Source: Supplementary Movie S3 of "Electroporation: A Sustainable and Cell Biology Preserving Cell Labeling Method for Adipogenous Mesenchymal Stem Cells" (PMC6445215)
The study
The authors compare ways of labelling these primary cells so they can be tracked: electroporation with an EGFP plasmid, electroporation with fluorescent nonsense DNA, and lentiviral transduction. They examine labelling, growth, surface markers and differentiation.

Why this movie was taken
It films labelled cells in osteogenic (bone-forming) differentiation medium. The cells were electroporated with pEGFP-N1 (EGFP under the CMV promoter), selected with G418 and expanded beforehand. Green is EGFP made from the plasmid; the culture is a mix of EGFP-positive and EGFP-negative cells, and no other marker is shown. Single panel, incubator fluorescence microscope, 40x objective, no scale bar. The stated interval is 2 min, but about half of the 694 frames are repeats, so distinct frames are about 4 min apart. The printed clock runs from 2015-09-29 13:07:56 to 2015-09-30 12:12:05, about 23 h.

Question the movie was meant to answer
Can individual EGFP-labelled cells be followed over about a day in osteogenic medium, and how do their movement, shape, brightness and condition behave over that time?

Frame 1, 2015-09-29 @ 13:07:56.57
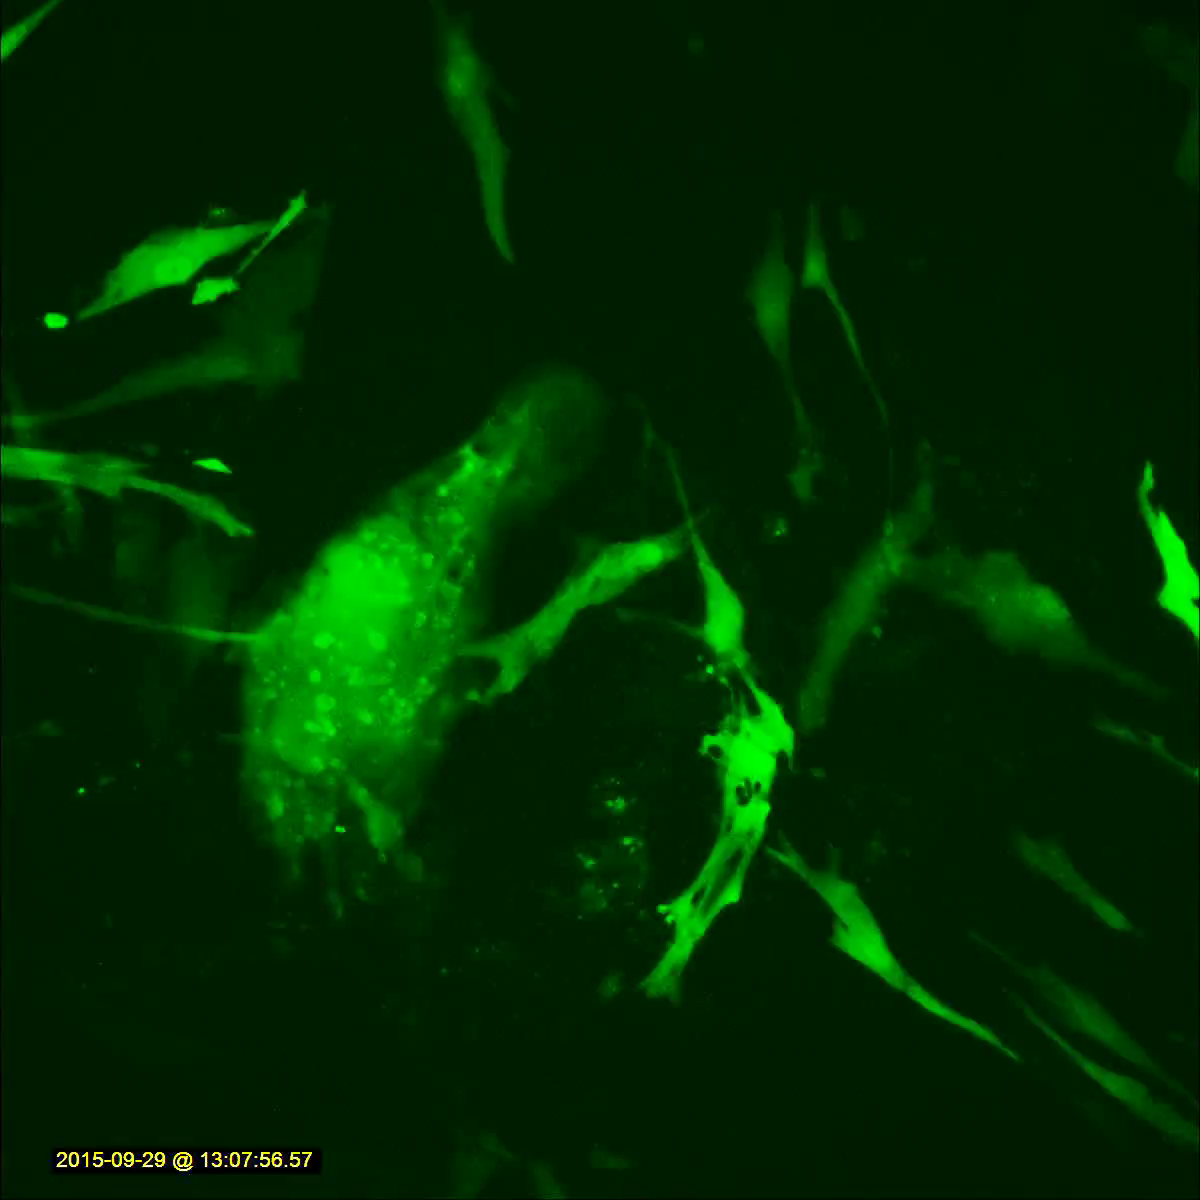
These are mesenchymal stem cells from human fat, migratory fibroblast-like cells that pull themselves along by extending actin-rich protrusions, gripping the substrate through integrin adhesions and retracting their tails. Osteogenic medium pushes such cells toward the osteoblast programme, but in other work matrix and mineral take days to weeks to build up. EGFP here reports only plasmid expression, so the coming day tests whether labelled cells stay traceable, motile and healthy, not whether they become bone.

The culture starts out attached and very heterogeneous. Most labelled cells are spindles with long, thin processes, as expected of polarised, adherent cells, and several touch or overlap. Their EGFP ranges from faint to very bright, probably reflecting differences in plasmid copy number, integration site and CMV silencing, as well as cell thickness. Unlabelled neighbours may occupy the dark spaces.

One cell is far larger, with a broad, hazy body, a brighter central region that may be its nucleus, and many bright granules. It could be an enlarged, senescent or polyploid cell loaded with lysosomes, though overlapping cells are not excluded. A very bright neighbour has a ragged outline and dark, EGFP-excluding holes, probably vacuoles, and may be stressed. Bright puncta without a visible cell body could be debris, or vesicles inside unlabelled cells.

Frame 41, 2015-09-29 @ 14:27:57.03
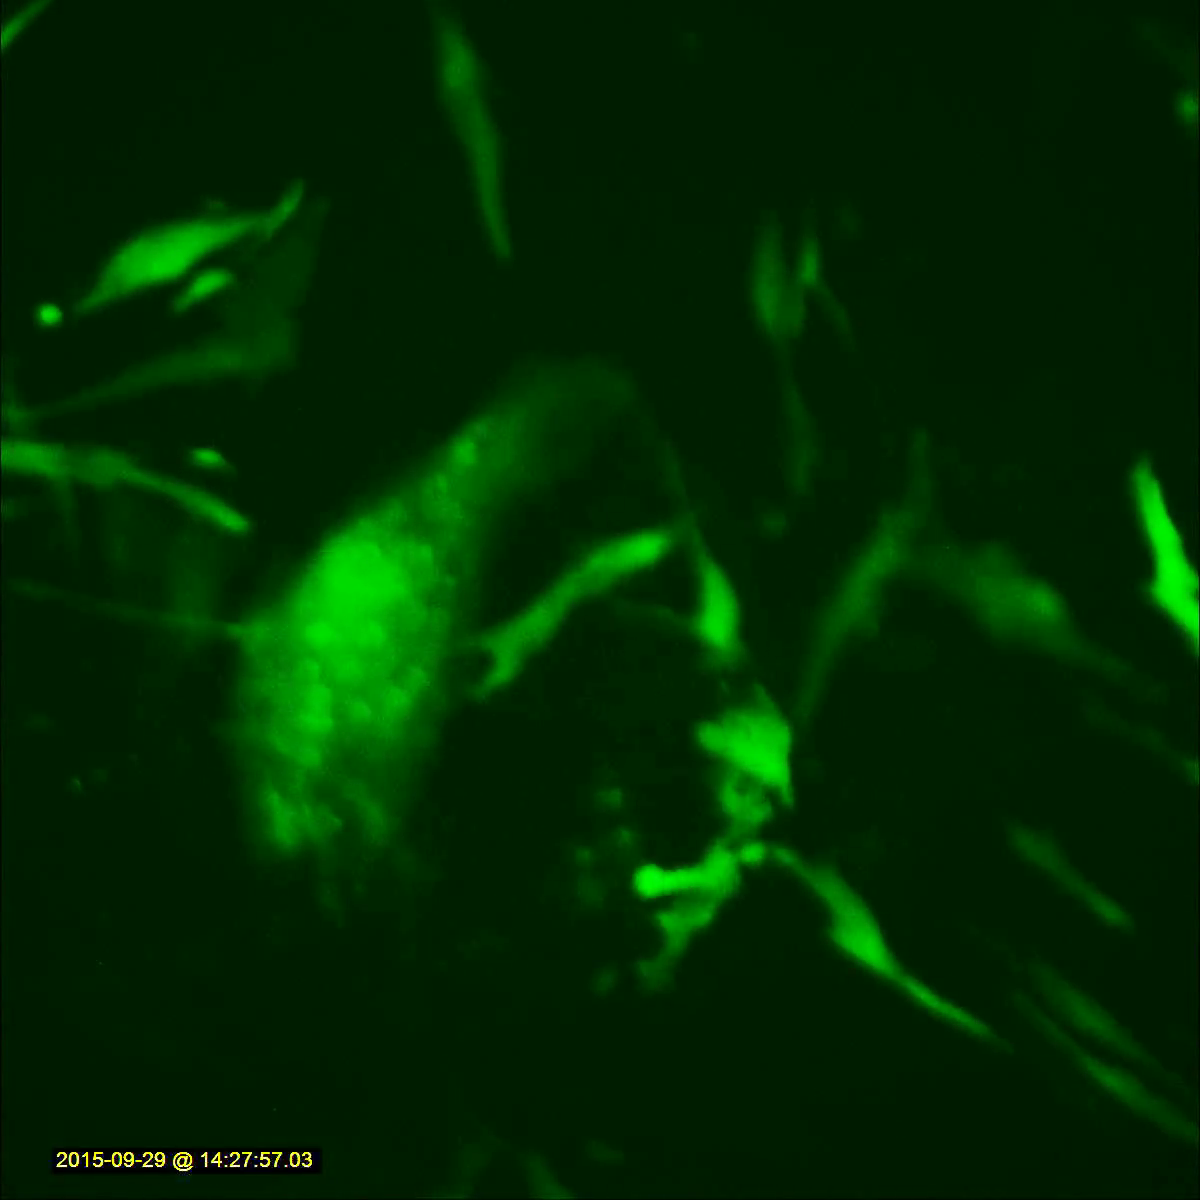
The very bright, vacuolated cell is remodelling its whole shape while its neighbours mostly hold position, so motility here is strongly cell-to-cell variable. It first draws its upper body into a compact mass over about an hour, then flares into a fan. In the last 8 minutes or so it throws out a blunt, bulb-tipped branch from its lower arm, while the old tail dims. Actomyosin contraction probably pulled the cytoplasm in and weakened old adhesions, and new protrusion followed, with cytoplasm flowing into the branch; so fast and smooth a bulb could also be a pressure-driven bleb. The bridge between its upper body and lower arm is now thin and full of holes, and its link to the spindle above has faded, so it may be tearing free or may be two overlapping cells. Such activity shows that it is alive, but stress or early blebbing death is not excluded.

The giant cell stays anchored. Its granules blur along with fine processes everywhere, which reflects softer focus, not loss of vesicles.

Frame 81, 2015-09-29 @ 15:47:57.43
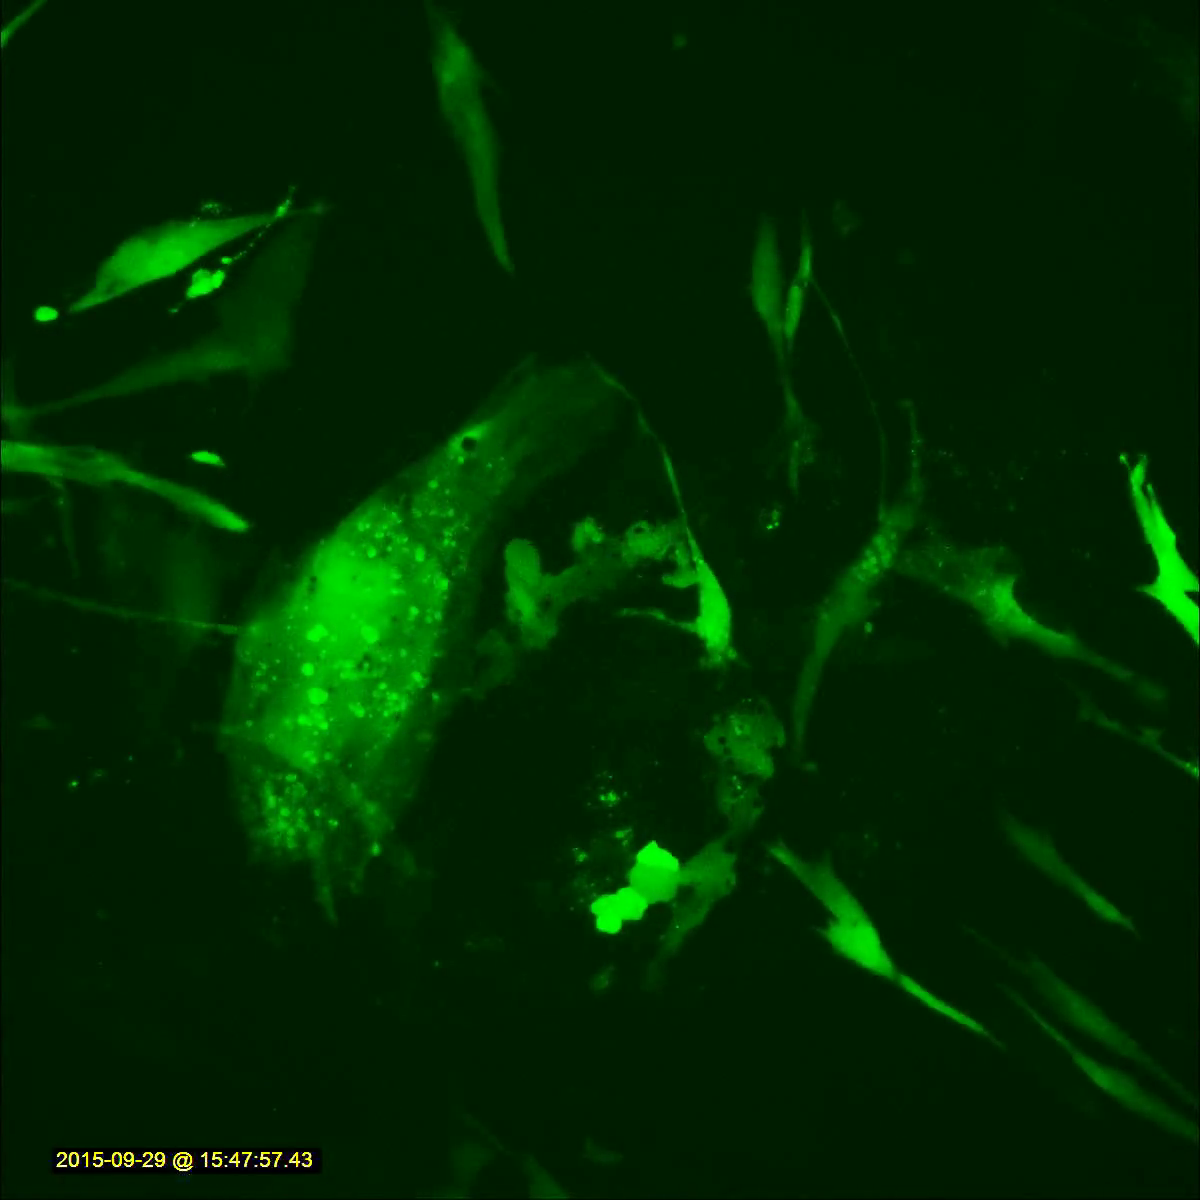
A second cell is now breaking down: the smooth spindle beside the giant cell shows a bright bump at 14:56, is blebbed at the end facing the giant cell by 15:00, turns ragged along its whole length by 15:08, and then swells into rounded, dim lobes. Sharper focus returned in the same minutes and makes the change look sharper, but the damage spreads from one end to the other and keeps changing afterward. This looks like blebbing death, in which the cortex loses its grip on the membrane; the dimming probably means EGFP is leaking out, though thinning could contribute.

The vacuolated cell is probably dying too. Its branch thickened within about 15 minutes and became a cluster of very bright lobes, while its upper body and lower arm dimmed. I earlier read that branch mainly as new protrusion with cytoplasmic inflow; bleb-driven fragmentation now fits better. Phototoxicity or prior stress could be the cause, but the frames cannot say.

The giant cell stays anchored, and its vesicles and a dark vacuole are now resolved. Most other spindles keep their shape and place, so the damage is selective.

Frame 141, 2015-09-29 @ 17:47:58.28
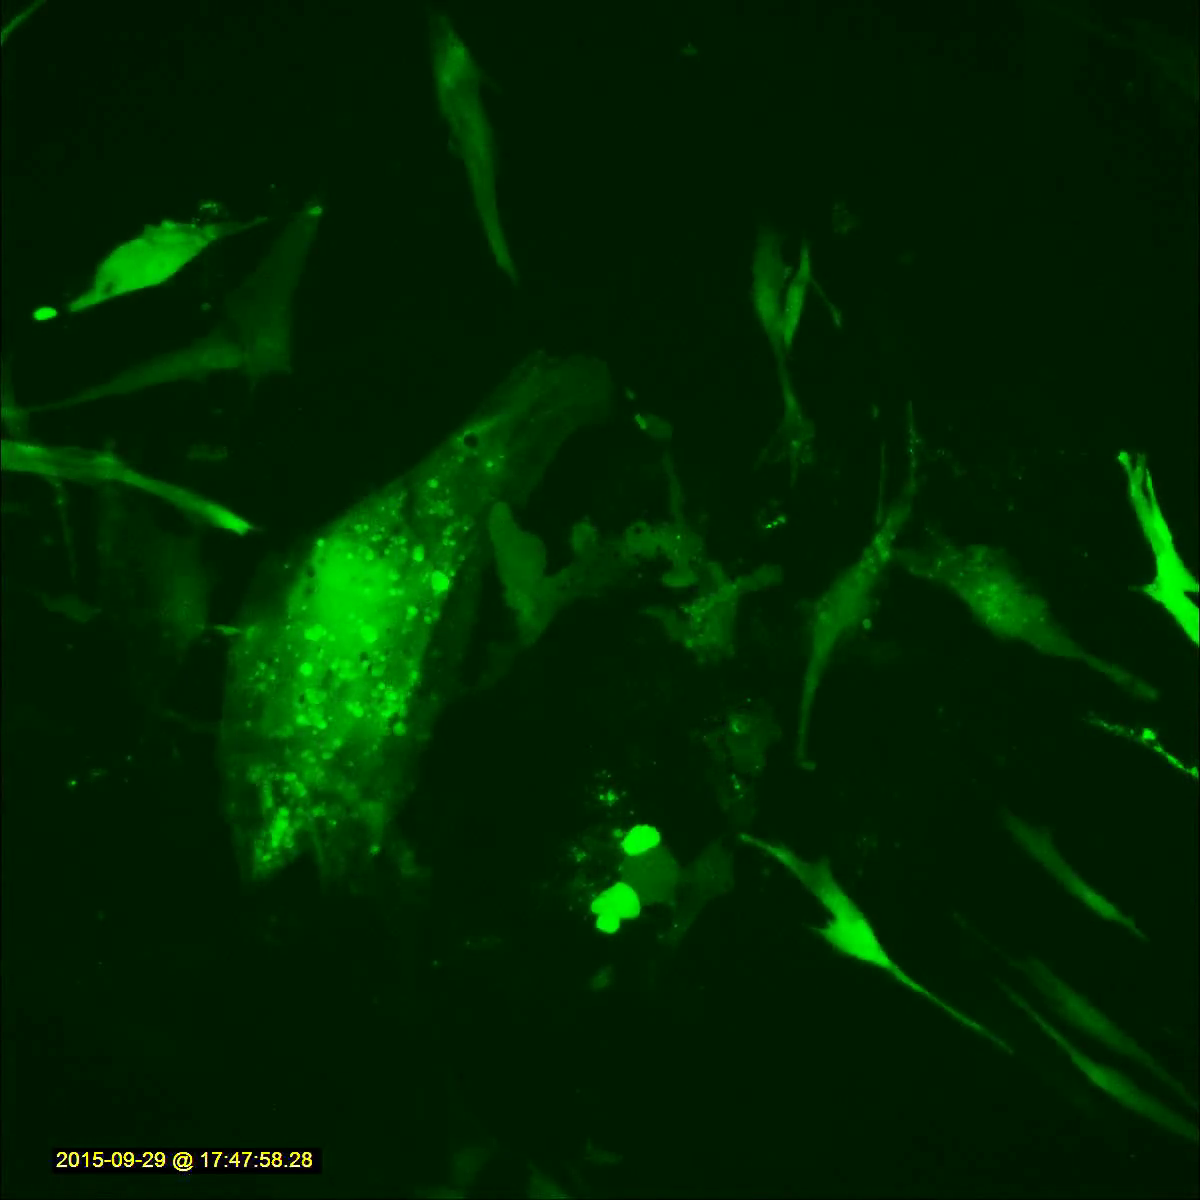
A third labelled cell dies here, and quickly: the small bright cell whose long tail reaches the giant cell's tip has its processes break into beads first, by 16:16, while its body is still smooth. The body then turns ragged and blebbed between 16:20 and 16:24 and fades steadily. Thin processes losing cortical support before the body, with EGFP leakage last, would explain this order, but no marker separates apoptosis from necrosis.

A cell lying mostly beyond the right edge is also in trouble. Its visible process contracts into a shorter, brighter one between 16:48 and 17:00, and is ragged and beaded by 17:47.

In the vacuolated cell's remains, the middle lobe fades slowly throughout the two hours while the lobes on either side stay bright. They are therefore probably separate, membrane-bound compartments that leak individually, which fits fragmentation rather than uniform bleaching. Two small bright bodies, one beside the upper-left spindle and one near the left-edge spindle, flare or fray and lose their EGFP between about 16:50 and 17:15, so they too probably ruptured. The upper-left spindle becomes shorter and lumpier.

The slender upper cell's long process is severed rather than smoothly withdrawn: its middle vanishes between 16:16 and 16:20, leaving a short stub and a stranded length beside the granular spindle. The granular cell beyond that spindle becomes fuller, and the giant cell stays anchored while its lower margin and granules rearrange.

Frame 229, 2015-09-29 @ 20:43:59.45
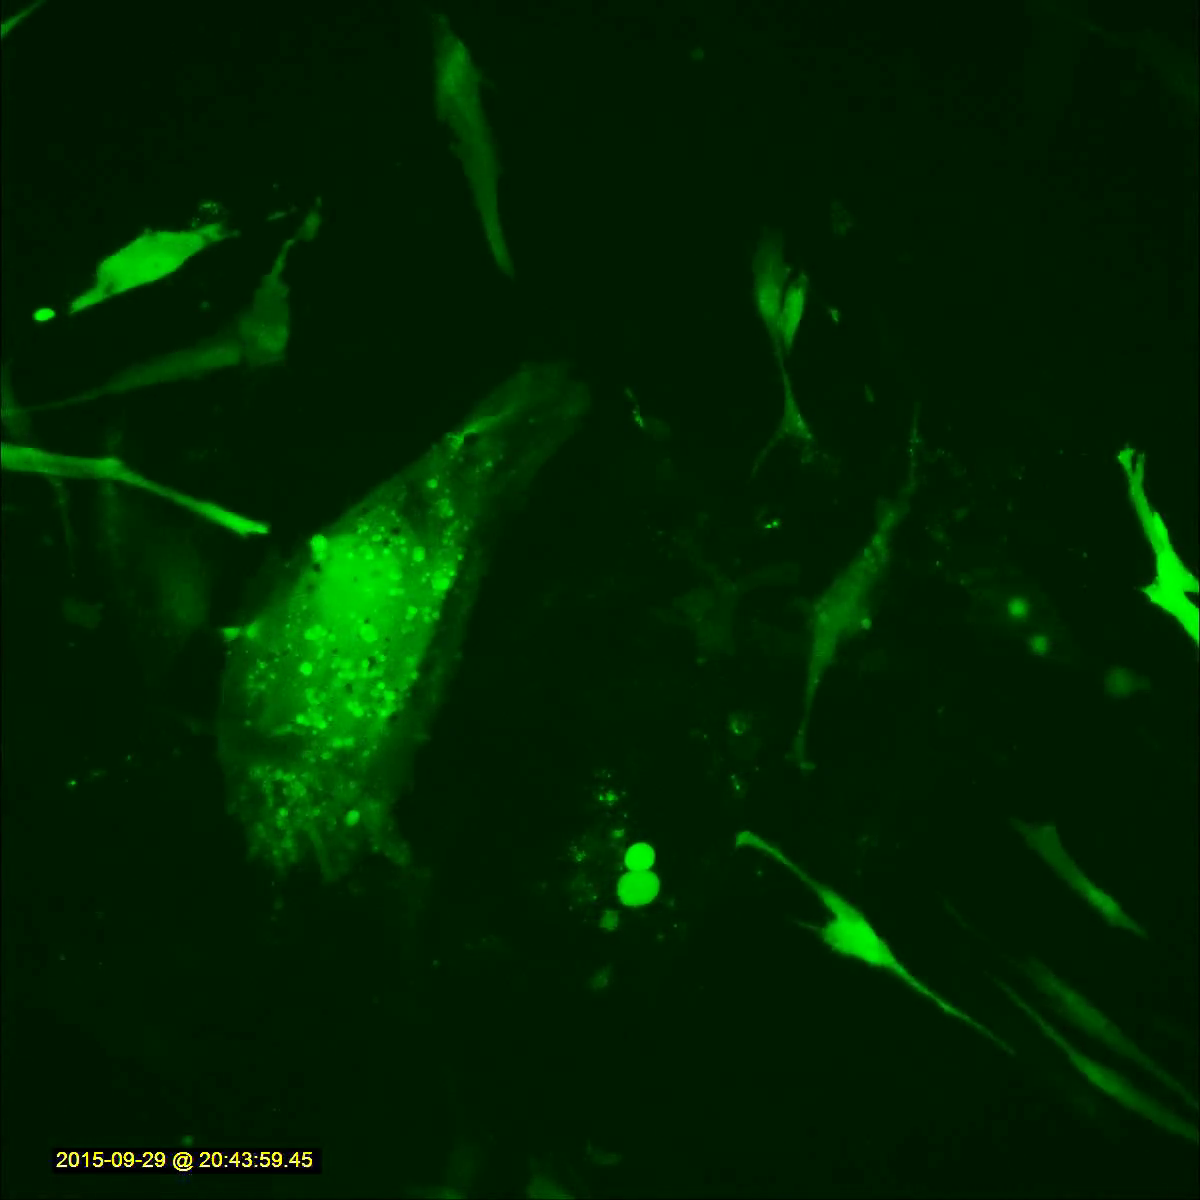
Two more labelled cells are lost. The granular cell at the far right of the dying group, beside the surviving granular spindle, holds its fuller shape until about 18:36, is ragged by 18:48, and by 19:15 is a dim outline with a few round bodies. I had listed its filling out beside the deaths without a cause; it may have been early contraction. Rapid loss of body signal with small spheres left behind suggests membrane rupture plus sealed blebs.

The contracted, beaded process at the right edge stays bright until 18:48 and is nearly empty by 19:00. Contraction, beading and then abrupt EGFP loss again fit membrane failure, although most of that cell is out of view.

The lobed spindle beside the giant cell loses its last visible EGFP by 18:19. In contrast, the vacuolated cell's two brightest fragments keep their EGFP, round into spheres and come to touch, while a third, smaller one fades from about 20:00. They probably have intact membranes but no cytoskeleton holding their shape, so brightness here does not mean viability.

The pale triangular cell narrows its broad arm by about 19:45 into a beaded strand, through retraction or early breakdown. The giant cell stays anchored, but its tip draws back slightly and the granules clustered at its lower end disperse. The spindle to its left advances its tip modestly.

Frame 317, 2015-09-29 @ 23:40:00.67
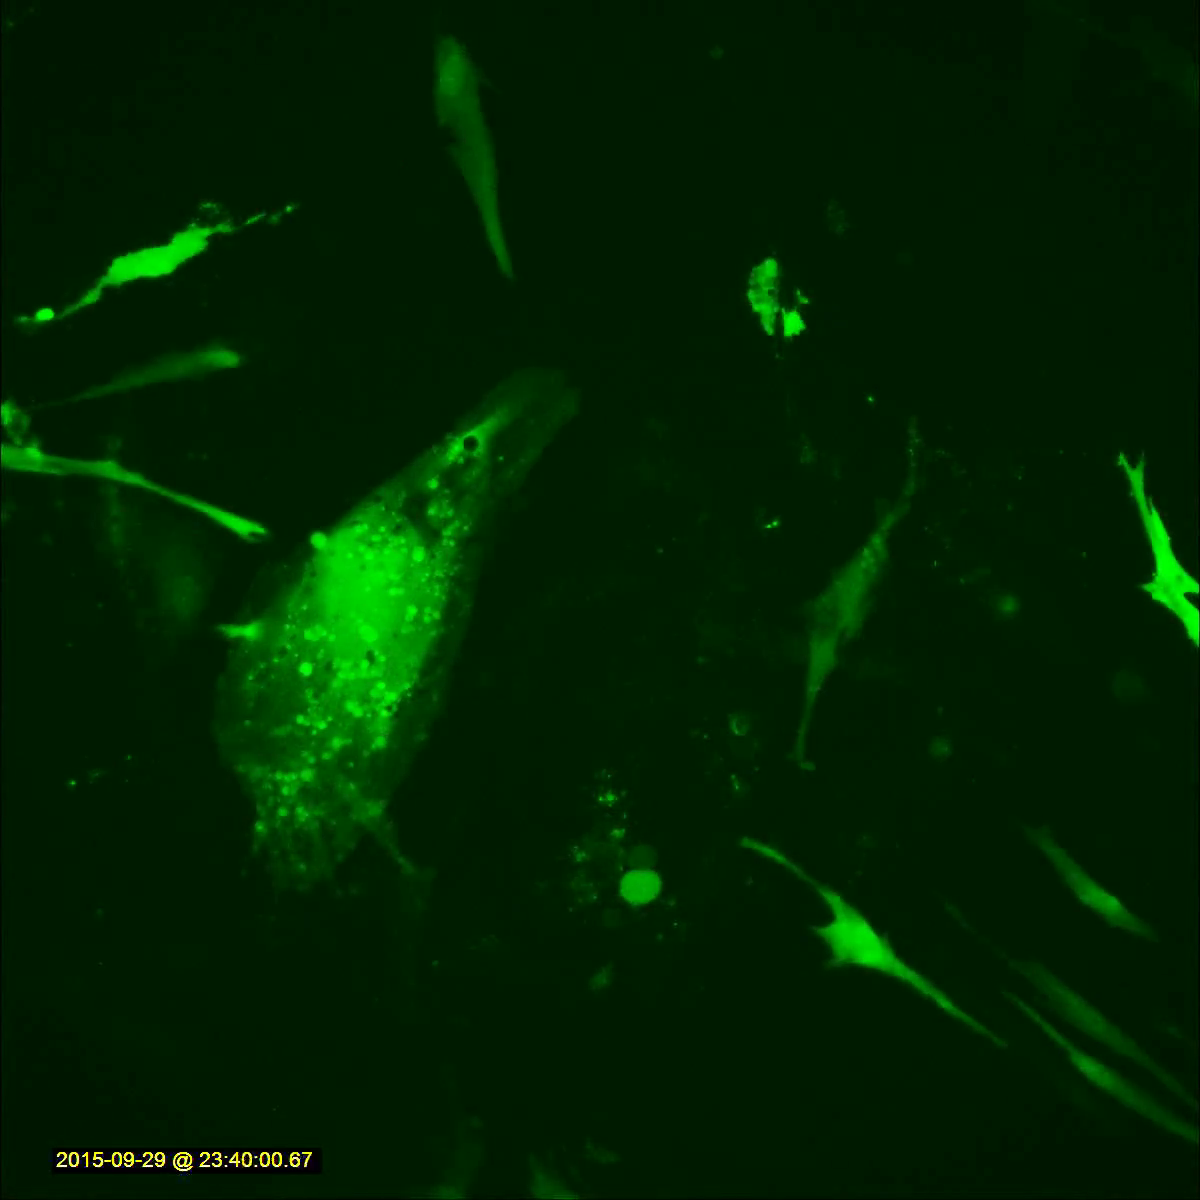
Death keeps spreading cell by cell. The pale triangular cell's beaded strand was early breakdown, not simple retraction: its body snaps into a compact, brighter mass by 20:52, is ragged and dimming by 21:15, is a pair of faint ghosts by 21:39 and is gone by 22:12. The spindle touching it keeps its EGFP, so that was a separate cell with an intact membrane.

The upper two-lobed cell looks like two cells dying in sequence. One lobe contracts into a bright, ragged mass between 21:00 and 21:08 as the stalk below empties, then becomes lobed, while the other stays smooth until at least 23:20 and has shrunk abruptly by 23:40. Contraction concentrates EGFP, so this brightening is probably not new expression. The bright spindle at the upper left narrows between 21:39 and 22:12 into a lumpy body with beaded ends and may be next, yet by 23:08 a thin process reaches past the small bright bead at its lower end. A ragged, rounded body also appears at the left edge at about 23:08.

The dead vacuolated cell's two spheres leak at different rates. From about 21:00 the upper one fades smoothly, losing roughly half its EGFP in an hour and a half, while its partner dims only a little. They are therefore separate compartments with slowly leaking membranes rather than spheres that burst. The giant cell remains anchored, but the dark vacuole in its tip enlarges and its lower margin pulls in, leaving a thin strand.

